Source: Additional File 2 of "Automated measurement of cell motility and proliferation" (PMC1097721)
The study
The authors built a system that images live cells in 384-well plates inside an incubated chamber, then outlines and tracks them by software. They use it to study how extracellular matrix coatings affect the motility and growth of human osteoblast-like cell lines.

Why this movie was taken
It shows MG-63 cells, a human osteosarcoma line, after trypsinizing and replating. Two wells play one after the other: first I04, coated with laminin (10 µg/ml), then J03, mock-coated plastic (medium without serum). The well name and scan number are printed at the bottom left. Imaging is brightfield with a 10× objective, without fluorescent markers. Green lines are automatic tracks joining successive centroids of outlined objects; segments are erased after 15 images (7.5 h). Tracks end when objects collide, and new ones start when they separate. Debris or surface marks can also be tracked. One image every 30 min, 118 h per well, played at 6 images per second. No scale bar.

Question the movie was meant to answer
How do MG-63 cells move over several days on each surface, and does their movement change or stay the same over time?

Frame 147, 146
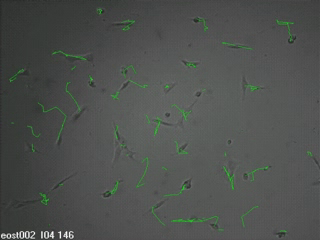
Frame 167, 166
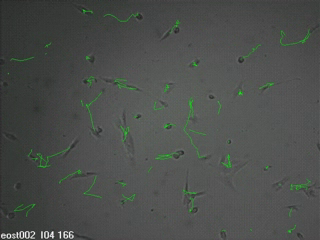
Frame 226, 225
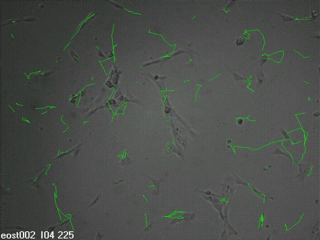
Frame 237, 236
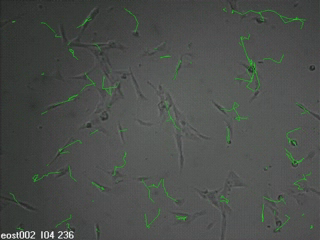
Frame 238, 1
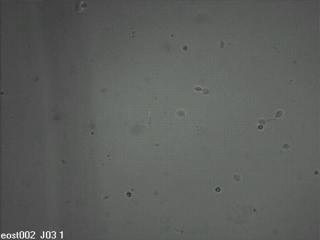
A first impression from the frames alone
A broad flattened cell becomes an outsized sphere within one scan and seems to stay round for up to about 20 h. Seen: a flat cell rounds between scans 169 and 170 into a sphere about 1.4 times as wide as other rounded cells. It is round at 175, still round over thin spread cells at 188, and dark and granular at about 197-202. Inference: if rounded cells are near-spherical, 1.4 times the diameter means about 2.7 times the volume, which fits a polyploid or multinucleate cell or a fused pair. A fast, complete rounding followed by no visible division suggests mitotic entry with arrest. Toxicity, loss of adhesion, or one cell taking up another are alternatives.

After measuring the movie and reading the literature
One oversized cell rounds up, stalls, then collapses
In the laminin-coated well one unusually large cancer cell rounded up as if to divide, stayed a smooth ball for about nine to ten hours, then turned lobed, smaller and dark like a dying cell; whether it was really trying to divide could not be tested.

The tests that would decide the matter (DNA content, chromatin state, cyclin B1) cannot be run on this brightfield movie. What follows is one cell, with its shape and size measured and its cell-cycle state inferred.

MG-63 cells here mostly crawl as spindles and sometimes round up. Two mock-well cells become small sharp balls for two or three scans and split, though one sits in a cluster. A laminin-well cell is round for one scan and then two-lobed.

The reported cell starts similarly. Broad and flat in the laminin well, it contracts at frame 170 and is a perfect sphere at 171. Its segmented diameter is 9.0-10.0 px in seven clean frames; only 1 of 93 other clean round detections in the well reaches 8.9 px, and their median is 6.2. An edge fit agrees at 10.4 px where it works, but it fails in several frames. The first reader's 1.4-fold estimate of width is supported; the volume depends on assuming spheres.

The duration needs correction. The smooth sphere lasts from frame 171 to 189, 9-10 h. It becomes two-lobed at 190, several-lobed at 191 and then a smaller dark body for about ten more hours. That later body looks like a corpse. Whether the second lobe at 190 is a cleavage, a bleb or a neighbour cannot be decided.

Failed mitosis followed by death is the best single reading, at about even odds. Two results count against certainty. Other laminin-well cells stay round for hours without this ending: one moves while round over frames 89-102 and spreads later, and a two-lobed rounded body persists through frames 70-83. And on mock plastic a cell of ordinary width, 7.2 px, rounds for about 8 h and then condenses, so neither large size nor laminin is shown to be the cause. Fusion as the source of the size is open, because the cell emerges from overlapping cells. Neither other movie gave a case: one is too small to test and the other was weakly tested.

The source paper, searched by keyword, and nine figures with MG-63 data do not show it. The nearest opened paper shows osteosarcoma-derived cells held in AAV-induced mitosis for 12.5 h on average and then dying (PMC3154265). Untreated sarcoma lines already show mitoses up to 432 min, with no difference between diploid and tetraploid clones (PMC5369993). What remains is one undrugged MG-63 example of a known kind of event.

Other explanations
1. Rounding and detachment before death, without mitosis (about 0.35). For: ends as a dark irregular body; long rounding without evident mitosis is common here. Against: onset and sharp edge look like the cells that split, and 9 h of smooth unshrunken sphere before blebbing is long for ordinary apoptosis (established knowledge).
2. Fused pair (about 0.1-0.15 as the origin of the size; compatible with either fate). For: it emerges from overlapping cells at frames 143-165. Against: overlap is not fusion and fusion is not seen.
3. Stack of cells or engulfment (about 0.05 for the sphere). For: small bodies and spindle cells touch it at 180-189. Against: isolated single ring at 171-172.
4. The body after frame 190 belongs to another cell (about 0.1). For: crowding at 190-196; a lobe at 190 may be a neighbour. Against: continuous position and no second sphere seen leaving.
5. Imaging artefact (below 0.02): no held frames at the event and neighbours keep normal size and focus.
6. Laminin effect: not supported; 1 oversized case on laminin and 1 ordinary-sized case on mock plastic cannot be compared as rates.

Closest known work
Nearest, PMC3154265 (passages opened): osteosarcoma-derived U2OSp53DD cells blocked in mitosis 12.5 h on average distort and die without detectable exit; untreated cells take about 1.5 h. Same: tissue of origin, brightfield/phase, hours-long rounding, distortion, death. Differs: induced by inactivated AAV, mitosis proven by staining.
PMC5369993: untreated sarcoma lines with mitoses of 16-432 min; diploid and tetraploid clones have similar durations, which speaks against large size as the cause of delay.
PMC2669054: untreated myxofibrosarcoma, multinucleated cells arise mostly by division without cytokinesis; a possible origin of large cells.
PMC3006339: drug- or Cdc20-siRNA-arrested cells slip or die. PMC8257792: untreated oesophageal cancer cells, slippage after up to 3 h.
PMC10257419 (abstract only): CENP-E inhibition holds tetraploid cells in mitosis longer.
Left as new: one undrugged MG-63 example, with mitosis and ploidy unproven.

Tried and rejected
Rejected: continuous rounding for 20 h. Rejected: size as the cause of the stall (ordinary-sized mock case; PMC5369993). The first edge search wandered; the constrained one still fails in painted or crowded frames, so the size claim rests mainly on segmentation. Automatic linking broke the event, so durations were read by eye frame by frame. Ancestry could not be resolved. S3 detections were mostly caption text or paused frames; one viewed candidate was an ordinary, recently spread cell. A search for clean laminin-well divisions gave one probable division, not followed to two separate daughters, and one long-lived doublet. My earlier statement that no repeated frames exist was narrowed after measuring: frames 1-2 are nearly identical.

